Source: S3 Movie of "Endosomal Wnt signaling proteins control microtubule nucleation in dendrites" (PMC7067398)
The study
The authors work on neurons in living Drosophila larvae and ask how microtubules are organised in dendrites and whether Wnt signalling proteins, including the scaffold protein Axin, have a part in it.

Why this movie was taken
It belongs to an axon injury assay. The axon of a ddaE sensory neuron in the body wall of a third-instar larva was cut near the cell body with a pulsed UV laser, and the comb dendrite of the same cell was filmed 8 hours later. The neurons express EB1-GFP, which marks growing microtubule plus ends as moving spots (comets). Left panel: control RNAi (Rtnl2, thought to be a pseudogene). Right panel: Axin RNAi. The cell body lies towards the bottom in both. The frames look contrast-inverted, so dark should mean more EB1-GFP. One frame per second; the printed clock runs from 0 to 299 s. Scale bar 10 µm. The labels do not mention the injury; that comes from the caption and file order.

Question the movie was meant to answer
How does microtubule growth in the dendrite after axon cutting compare between control and Axin RNAi neurons?

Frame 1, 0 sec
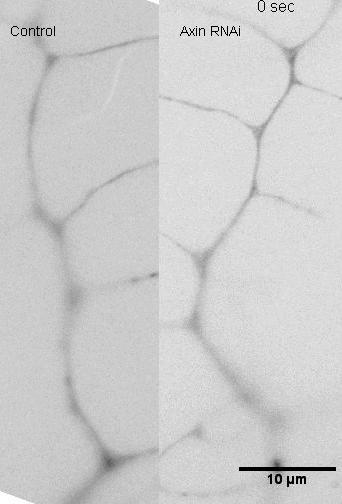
Both ddaE neurons are, by the caption, eight hours into their response to losing an axon, and the question is how much new microtubule growth their dendrites are supporting. Each panel shows part of a comb dendrite, a main trunk with side branches, with the cell body toward the bottom. EB1-GFP binds the growing plus ends of microtubules, so each polymerising end should appear as a moving comet against the diffuse, unbound pool. In uninjured dendrites of these neurons, most microtubules are known to point minus-end-out, so comets run mainly toward the cell body. Earlier work showed that axon injury raises the number of growing microtubules, through nucleation that needs γ-tubulin and helps protect the dendrite. γ-Tubulin is concentrated at branch points, and the Axin knockdown tests whether this scaffold supports that response.

Both arbors look continuous, without the beading or breaks of degeneration. The control has a compact EB1-GFP spot with a fainter one beside it on a side branch, and a denser streak in the lower trunk, all probably comets. The Axin RNAi trunk is smoother, with few distinct candidates. The widened branch points are rich in EB1-GFP in both, probably reflecting cytoplasmic volume more than growing ends. One frame cannot show movement, direction or frequency, so no difference is established yet.

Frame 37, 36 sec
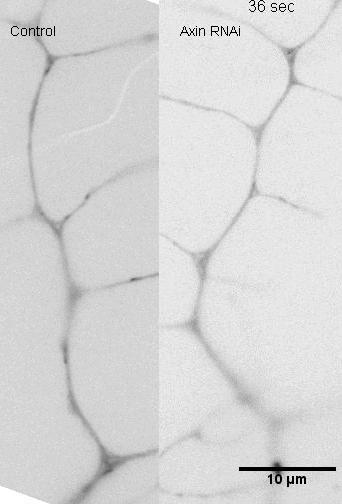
Both neurons are polymerising dendritic microtubules eight hours after axon cutting, so Axin knockdown has not abolished growth. In the control, two comets on the lower side branch each advance 2–2.5 µm toward the trunk, and a pair in the lower trunk runs 3–4 µm toward the cell body, near 0.12 µm/s. Another EB1-GFP streak passes through the uppermost branch point and on down the trunk. This fits minus-end-out microtubules, whose plus ends grow inward. Not every end obeys: on the branch above, two comets separate from almost the same place within the first 10 s, one heading for the trunk and one about 1.6 µm outward. Nucleation there would explain that, but two ends that happened to cross would look the same.

The Axin RNAi neuron also grows microtubules both ways. One comet advances about 1.5 µm toward the trunk on the right side branch, another travels along a fine branch near the cell body, and a faint one gains about 1 µm inward in the proximal trunk. In the mid-trunk a comet runs about 1.8 µm outward by 20 s, so at least one microtubule there points plus-end-out. A lower-trunk spot stays put for over 20 s, so it is probably not a growing end.

The control is richer in comets, but focus drift hides some in the Axin RNAi neuron.

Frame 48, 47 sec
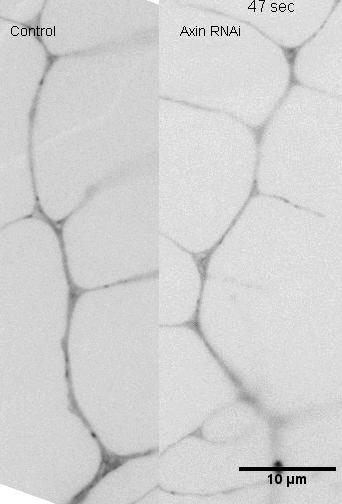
The control dendrite is polymerising several microtubules at once, and most grow toward the cell body, the direction expected of minus-end-out polymers. The comet below the uppermost branch point keeps a clear track, gaining a little over 1 µm in 11 s. The lower-trunk EB1-GFP streak holds two separate ends that advance about 1.4 and 0.9 µm, and a further comet stands out just distal to the broad branch point by 46 s. The lower side-branch comet adds about 1 µm, but the spot ahead hardly advances and may be slowing. On the branch above, the inward comet reaches the junction and lingers, perhaps because a growing tip is slowed or steered there. Its partner goes on growing outward by nearly 1 µm, so the inward bias is not absolute.

In the Axin RNAi neuron, two new spots become distinct between 41 and 47 s, one in the mid-trunk and one on the right side branch. The trunk spot has edged a few tenths of a micrometre outward, too little yet to be sure of growth, and the momentary defocus at 45 s adds doubt. The control looks more active here, but unequal focus still prevents a fair count.

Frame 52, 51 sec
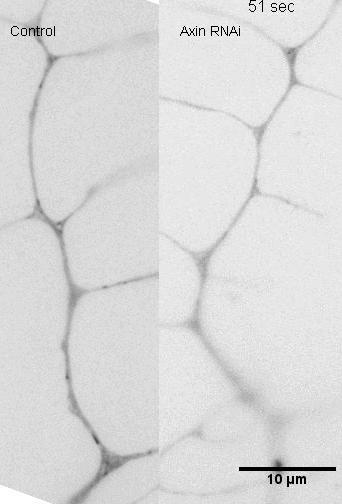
The control dendrite keeps extending several microtubules toward the cell body, at a fairly steady pace. The leading EB1-GFP comet in the lower trunk gains about 0.6 µm in 4 s and nears the broad branch point, with other ends several micrometres behind it creeping the same way. The comet below the uppermost branch point advances about 0.4 µm, which is its usual rate near 0.1 µm/s. The spot at the next junction inches forward a few tenths of a micrometre, which fits slow growth or steering better than a complete stall. On the lower side branch, a second spot stands out farther from the trunk, possibly a following comet, but its direction is unclear.

In the Axin RNAi neuron, the mid-trunk and right side-branch spots persist and each shifts slightly outward. Four seconds is too short to prove growth by itself, but the direction matches the few seconds before. Its proximal arbor blurs, so weakening there cannot be read as microtubules ceasing to grow.

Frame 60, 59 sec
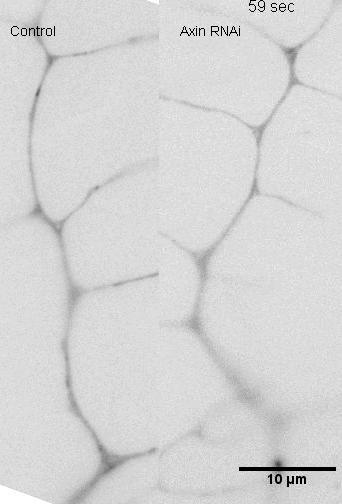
The control dendrite keeps adding tubulin at plus ends that grow mostly toward the cell body. The comet below the uppermost branch point advances about 0.8 µm in 8 s, again near 0.1 µm/s, while its EB1-GFP spot becomes sharper.

On the lower side branch, the outer spot moves 0.7–0.9 µm toward the trunk, supporting a second inward-growing microtubule, and the spot ahead of it weakens. The leading lower-trunk comet gains roughly 1 µm and becomes hard to separate from EB1-GFP in the broad branch point, so whether it crossed is unknown. A spot on the uppermost right branch gains about 1 µm inward, while the end on the branch below it edges outward, so distal side branches are supplying ends in both directions. No nucleation event is visible.

The Axin RNAi dendrite is growing too. Its mid-trunk and right side-branch spots have now each moved 0.6–1 µm outward since the mid-forties, so both are probably plus ends pointing away from the cell body, the opposite of the usual dendritic orientation. Its blurred proximal arbor still keeps any shortage of comets there from being a measured deficit.

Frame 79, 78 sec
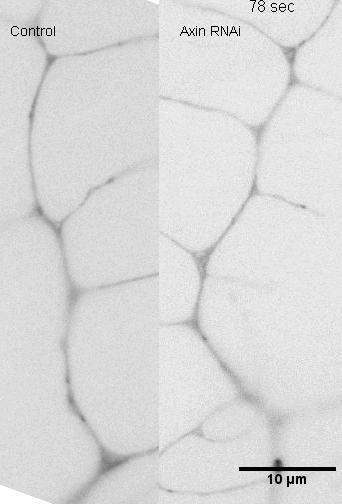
The control dendrite keeps several microtubules growing toward the cell body, and the lower trunk carries them as a procession. From about 65 s an EB1-GFP comet stands out there and advances roughly 1.6 µm by 78 s, with another about 4 µm behind it moving at a similar pace, near 0.12 µm/s, and an older one between them. An earlier leading spot reaches the edge of the broad branch point and is lost in its pool. The comet below the uppermost branch point gains about 2.4 µm in 19 s. Spaced comets like these probably come from separate microtubules, but no nucleation site is visible. On the middle side branch, the outward end continues by about 1.5 µm. It has now run nearly 5 µm from the place where it parted from its inward partner, so it marks a plus-end-out microtubule.

The Axin RNAi neuron's mid-trunk comet runs on outward to about 2.7 µm in all by 75 s, and the right side-branch comet moves out by another 1.3 µm. Both are now clear plus-end-out microtubules. Its proximal trunk returns to focus late, revealing a spot just below a branch point and another about 3 µm closer to the cell body.

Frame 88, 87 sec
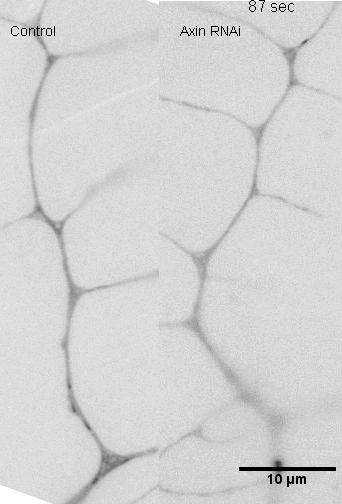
The control dendrite keeps polymerising microtubules toward the cell body in its lower trunk. The leading EB1-GFP comet gains about 1.1 µm in 9 s and the next about 0.9 µm, holding near 0.12 µm/s, while a third behind them moves roughly half as far. Their persistence through a focal shift at 82 s supports separate growing ends. The comet below the uppermost branch point shows no clear advance and fades into a broadened trunk, so it may have ended or left focus. The outward end on the middle side branch advances further, though it blurs as that branch leaves focus.

In the Axin RNAi neuron, a strong EB1-GFP spot just distal to the uppermost branch point shifts outward by only a few tenths of a micrometre, so its direction is still tentative. The right side-branch comet fades but keeps moving outward. In the proximal trunk, the two spots that came into focus at the end of the last interval both advance, by roughly 0.7–1 µm toward the cell body, so minus-end-out microtubules are growing there as well. Growth in this neuron is therefore present in both directions, and its proximal comets are faint mainly because the trunk is soft.

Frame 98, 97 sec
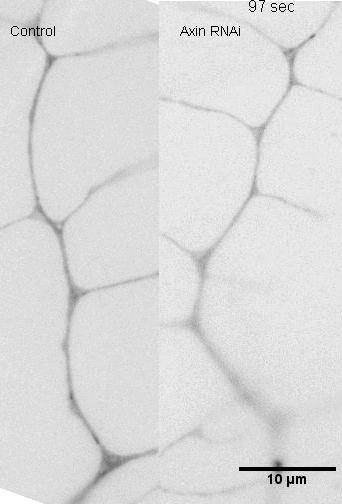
The control dendrite keeps growing microtubules toward the cell body. Its leading lower-trunk comet gains about 1.5 µm in 10 s, slightly faster than before, and reaches the neck of the broad branch point. The rearmost of the three EB1-GFP spots advances about 1.2 µm, near 0.12 µm/s. The one between them can no longer be separated, either because its end stopped growing or because it lost contrast. The upper trunk shows no convincing advance, so trunk growth is again clearest near the cell body.

The Axin RNAi neuron gives a strong track of its own. The spot beyond its uppermost branch point moves steadily outward along the side branch by about 0.9 µm, which settles my doubt at 87 s: this is a growing plus end pointing away from the cell body. The right side-branch comet gains a further 0.4 µm outward. A minority of plus-end-out microtubules is known in normal dendrites, but several in one small arbor, after another in the mid-trunk, raises the possibility that Axin loss disturbs polarity as well as amount. In the soft proximal trunk the two comets still drift toward the cell body, faintly.

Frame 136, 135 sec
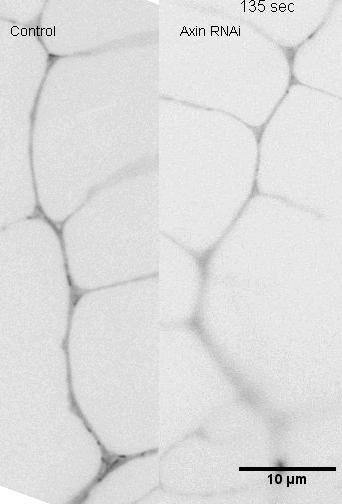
The control dendrite now has growing microtubules converging on its broad branch point near the cell body from two directions. The rear lower-trunk comet I was following gains almost 4 µm in 38 s, near 0.1 µm/s, and another EB1-GFP spot lies ahead of it by 135 s. From 122 s a comet on the adjoining side branch advances about 1 µm toward the junction. Discrete spots also resolve inside the branch point, so I earlier credited too much of its EB1-GFP to cytoplasmic volume alone. They may be arriving comets or locally nucleated ends; no origin is visible. New spots below the middle trunk junctions begin to move inward, while on the left side branch one end grows outward from the junction by about 1.5 µm.

The Axin RNAi neuron is still growing microtubules in several places. On the upper right branch a strong comet runs about 4 µm toward the trunk between 102 and 135 s, near 0.13 µm/s, as fast as the control's. The right side-branch comet reaches the end of the visible branch by 113 s. When the proximal trunk sharpens around 120–125 s it shows two comets moving toward the cell body, one having gained about 2 µm since 97 s. Growth there is fainter than in the control but not absent.

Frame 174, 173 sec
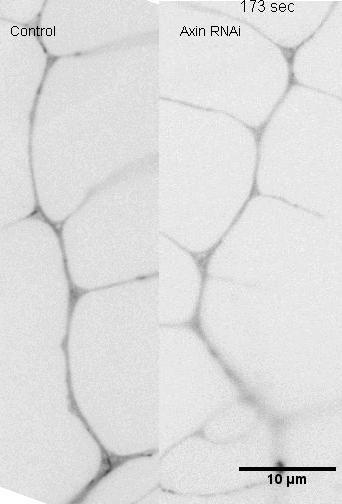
The control dendrite grows plus ends in both directions around its broad branch point. A lower-trunk EB1-GFP comet gains roughly 2.5 µm from 135 to 154 s and enters the branch point. Close to where it passes, another end sets off the opposite way and runs about 2.4 µm up the trunk by 173 s, a plus-end-out microtubule. A comet also runs about 3 µm out along the branch point's right branch. Elsewhere growth is inward: one comet advances about 3.5 µm down the upper trunk from about 143 s, another covers nearly 2 µm along the left side branch toward the middle junction from 154 s, and one moves about 1.4 µm inward on the opposite branch. A new end could have been nucleated beside the passing comet, or the two may simply have crossed.

The Axin RNAi neuron's upper right comet reaches the uppermost branch point by about 150 s and creeps into the trunk. Two faint comets run down its proximal trunk, each gaining 3–4 µm at about 0.1 µm/s, and a mid-trunk spot moves about 1 µm outward. This neuron therefore supports growth, with fewer clear tracks than the control, although the stretch nearest the cell body stays blurred and this is one neuron per genotype.

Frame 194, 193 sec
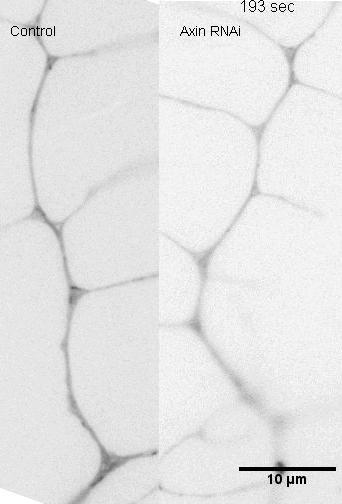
The control dendrite keeps polymerising microtubules along its whole visible length. In the upper trunk the EB1-GFP comet runs a further 2 µm toward the cell body by 193 s, near 0.1 µm/s, and a second enters behind it from about 181 s. The left side-branch comet reaches the middle trunk junction. In the lower trunk the outward end gains nearly another 1 µm, and at about 186 s a second spot separates from it and edges inward, so two ends now grow apart from one place. That could be a new microtubule starting on or beside an existing one, though a crossing cannot be excluded.

At the junction below the middle one, a strong EB1-GFP streak stands out from 186 s and shifts little; local nucleation or an arriving end could explain it, because defocus at 183 s hides its origin. A spot on the upper right branch drifts outward by about 1.4 µm, probably a plus-end-out microtubule.

The Axin RNAi neuron's mid-trunk comet moves about 1.4 µm outward, its third trunk comet in that direction. Its proximal trunk carries two comets inward, one gaining about 1.2 µm by 184 s and the other about 1.6 µm, and a third appears behind them from 188 s. They are faint but directed, so growth continues without Axin.

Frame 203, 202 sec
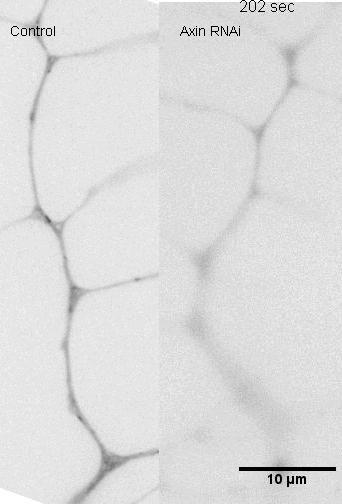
The control dendrite's plus ends keep growing mostly toward the cell body, and one now appears to make the turn that holds dendritic polarity uniform. An EB1-GFP spot at the middle trunk junction, probably the comet that arrived from the left side branch, shifts about 0.8 µm into the trunk toward the cell body and sharpens by 202 s. In other work on Drosophila neurons, kinesin-2 with Apc steers plus ends this way along existing microtubules (PMC5940173); that mechanism is only inferred here.

The upper-trunk comet gains roughly 0.9 µm in 9 s. In the lower trunk the two ends keep parting, one about 0.6 µm outward and the other a few tenths of a micrometre inward. The streak at the next junction fades, so its tip may have stopped or left focus. On the right branch there, a spot shifts only a few tenths of a micrometre inward, so its growth is unproven.

In the Axin RNAi neuron the mid-trunk comet edges a further 0.5 µm outward and a faint proximal comet gains about 0.7 µm inward, before progressive defocus reaches most of the arbor by 202 s. The loss of contrast then says nothing about growth.

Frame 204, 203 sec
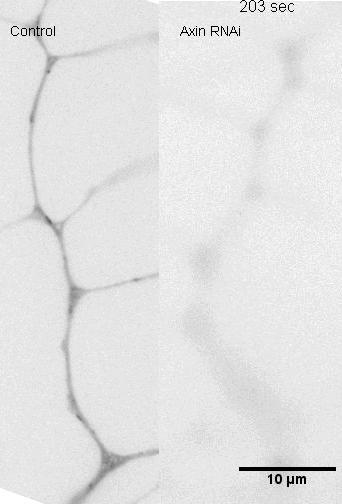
Neither neuron visibly changed its microtubule growth in this single second, and none was expected to: at the roughly 0.1 µm/s measured earlier, a plus end adds only about a tenth of a micrometre. In the control, the EB1-GFP spots in the upper trunk, at the middle trunk junction, on the right branch and in the lower trunk all persist. Any shift is too small to separate from frame-to-frame flicker. Their persistence fits ends that are still growing but does not prove it, so the right-branch spot stays undecided.

The Axin RNAi neuron's whole arbor fades and broadens together, including its branch points and fine left branch. That is loss of focus, probably from the larva moving, because neither EB1 release nor dendrite degeneration would blur an entire arbor within one second. No comet could be detected there now, so this moment says nothing about Axin's role in microtubule growth.

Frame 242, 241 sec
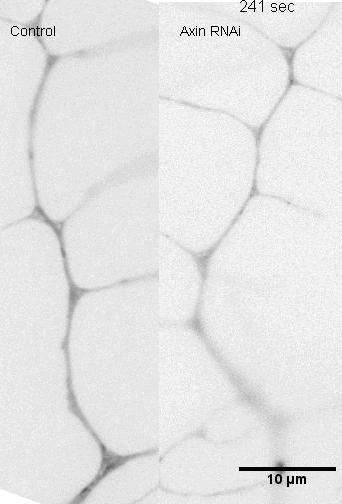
The control dendrite keeps growing plus ends toward the cell body, and the comet suspected of turning at the middle trunk junction now confirms its direction. It crosses the next branch point and runs on down the trunk, covering 4 µm by 241 s, which fits guidance along existing inward-pointing microtubules, though where it began remains unseen. The upper-trunk EB1-GFP comet gains about 3.9 µm, near 0.1 µm/s, and a second one behind it advances about 2 µm by 228 s, so a procession has formed there too. On the middle right branch the undecided spot gains about 0.6 µm inward by 215 s, and a second end behind it advances about 2 µm. Against this flow, the lower trunk's outward end grows about 4 µm away from the cell body at the same speed, so plus-end-out microtubules can extend far in an otherwise inward array.

The Axin RNAi arbor refocuses intact by 209 s, confirming that its fading was not degeneration. Its mid-trunk comet resumes a slow outward track of nearly 2 µm. At 222 s the proximal trunk is unusually sharp and shows one distinct streak, and from 232 s another comet gains about 1.5 µm inward. The intense spot nearest the cell body stays put, so it is probably not a growing end.

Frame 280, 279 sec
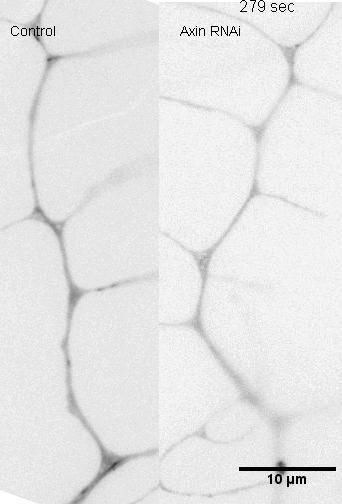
The control dendrite keeps supplying plus ends from its side branches, and the clear tracks there head toward the trunk. On the uppermost right branch, a strong EB1-GFP comet moves nearly 3 µm inward, reaching the branch point by 279 s. On the middle right branch, two spots advance in tandem by about 2.5 µm. Both branches run near 0.08 µm/s, a little slower than most trunk comets. Two closely spaced ends probably reflect separate microtubules rather than one, though where they began is unseen. In the lower trunk the long-lived outward end gains another 1.7 µm away from the cell body, now more slowly. Its inward neighbour reaches the broad branch point by about 262 s, as a comet climbing the lower process arrives there too, and a streak then edges out along the right branch.

In the Axin RNAi neuron, a faint proximal comet advances another 1 µm inward to about 254 s, and the outward mid-trunk comet ends near 246 s. Blur then hides the proximal arbor until about 266 s. When it returns from about 273 s it shows no distinct comet. That quiet spell fits sparser growth, but the view lasts only seconds.

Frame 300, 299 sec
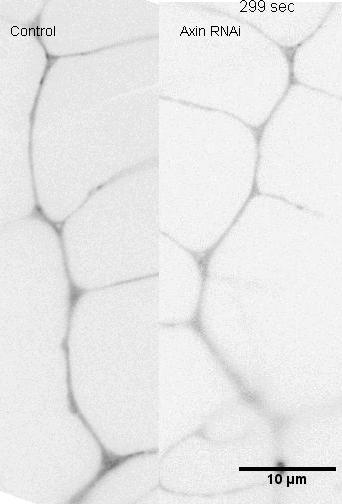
The control dendrite ends the movie still polymerising, and one plus end makes the polarity-preserving turn. The comet that reached the uppermost branch point turns into the trunk and runs toward the cell body, about 2.6 µm in 20 s, near 0.13 µm/s. A new comet also gains about 1 µm inward in the lower trunk from 286 s. The EB1-GFP streak inside the broad branch point moves about 2 µm out along the right side branch. If the cell body lies along the thick lower process, this is a plus-end-out microtubule, as is the trunk end that has now grown about 11 µm away from that branch point since 152 s. The inward bias is strong but not absolute. The tandem spots on the middle right branch disappear, perhaps because growth ended.

The Axin RNAi dendrite shows a late right-branch spot that edges outward by about 0.4 µm. Its proximal trunk stays soft. Over the movie its trunk gives roughly 11 directed tracks against about 19 in the control, and three of them run outward. That fits weaker injury-induced growth after Axin loss, perhaps through weaker nucleation, together with less uniform polarity. Defocus, one neuron per genotype and no uninjured view of these cells keep this suggestive.

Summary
Eight hours after axon cutting (timing from the caption), both ddaE neurons keep continuous dendrites without visible degeneration and still grow microtubules. EB1-GFP binds polymerising plus ends, so a directed comet reports growth. A plus end moving toward the cell body marks a minus-end-out microtubule, the usual dendritic orientation.

The control grows repeatedly throughout. Comets pass down its lower trunk from the first seconds, in procession at about 65–97 s, mostly near 0.1 µm/s. Side branches send ends inward throughout, and the upper trunk does so at 17–78 s and again from about 143 s. Two comets turn toward the cell body at junctions (about 173–241 s and 279–299 s). A minority grow outward: one along a side branch (4–110 s) and one about 11 µm up the lower trunk (152–299 s).

The Axin RNAi neuron grows fewer ends, and more of its trunk ends point outward. Three comets run outward in the mid-trunk (2–20, 41–75 and about 164–246 s), others run outward on side branches (45–113 and 72–103 s), and a fast one comes inward (102–150 s). Its proximal trunk carries faint inward comets from 77 to 125, 105 to 199, 150 to 184 and 232 to 254 s. No nucleation event could be proved in either.

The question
The movie answers this partly. The control trunk gives about 19 directed tracks over roughly 44 µm and the Axin RNAi trunk about 11 over a similar length. This fits Axin supporting the injury response, but the difference is moderate. Defocus hides comets in the Axin RNAi proximal trunk, so the deficit may be exaggerated. The better evidence is its upper trunk, which is in focus most of the time and shows almost no growing ends. Polarity differs too: about 2 of 19 control trunk tracks run outward, against 3 of 11. In the same paper's movie of other ddaE neurons, whose caption mentions no injury, the control trunk carries about 8 tracks over 35 µm and the Axin RNAi trunk about 10 over 40 µm, several outward. The injured control is thus busier than that reference, and the injured Axin RNAi neuron is not. Later work describes Axin as needed for branch-point γ-tubulin, polarity and the injury response (PMC11703082). One neuron per condition does not prove it here, and nucleation itself is not reported.

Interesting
1. Control plus ends entering junctions from side branches turn toward the cell body, probably guided along existing microtubules. I am fairly confident for the 279–299 s turn and less so for the earlier one, because its passage through the junction is hard to follow. Filming many junctions with and without kinesin-2 or Apc knockdown would test steering.

2. All three comets in the Axin RNAi mid-trunk run outward, while those in its proximal trunk run inward. Local loss of nucleation control or failed steering could produce this, or chance. The directions are clear; the cause is a guess. Kymographs of matched trunk segments in many neurons, with Axin rescue, would test it.

3. In the control, ends part in opposite directions from one place on a side branch (about 4–10 s) and in the lower trunk (about 150 and 186 s). New microtubules starting on or beside growing ones would do this, but crossing ends would look alike. Confidence is good for direction and low for origin. Faster volumetric imaging of EB1 with tagged γ-tubulin could locate their starts.

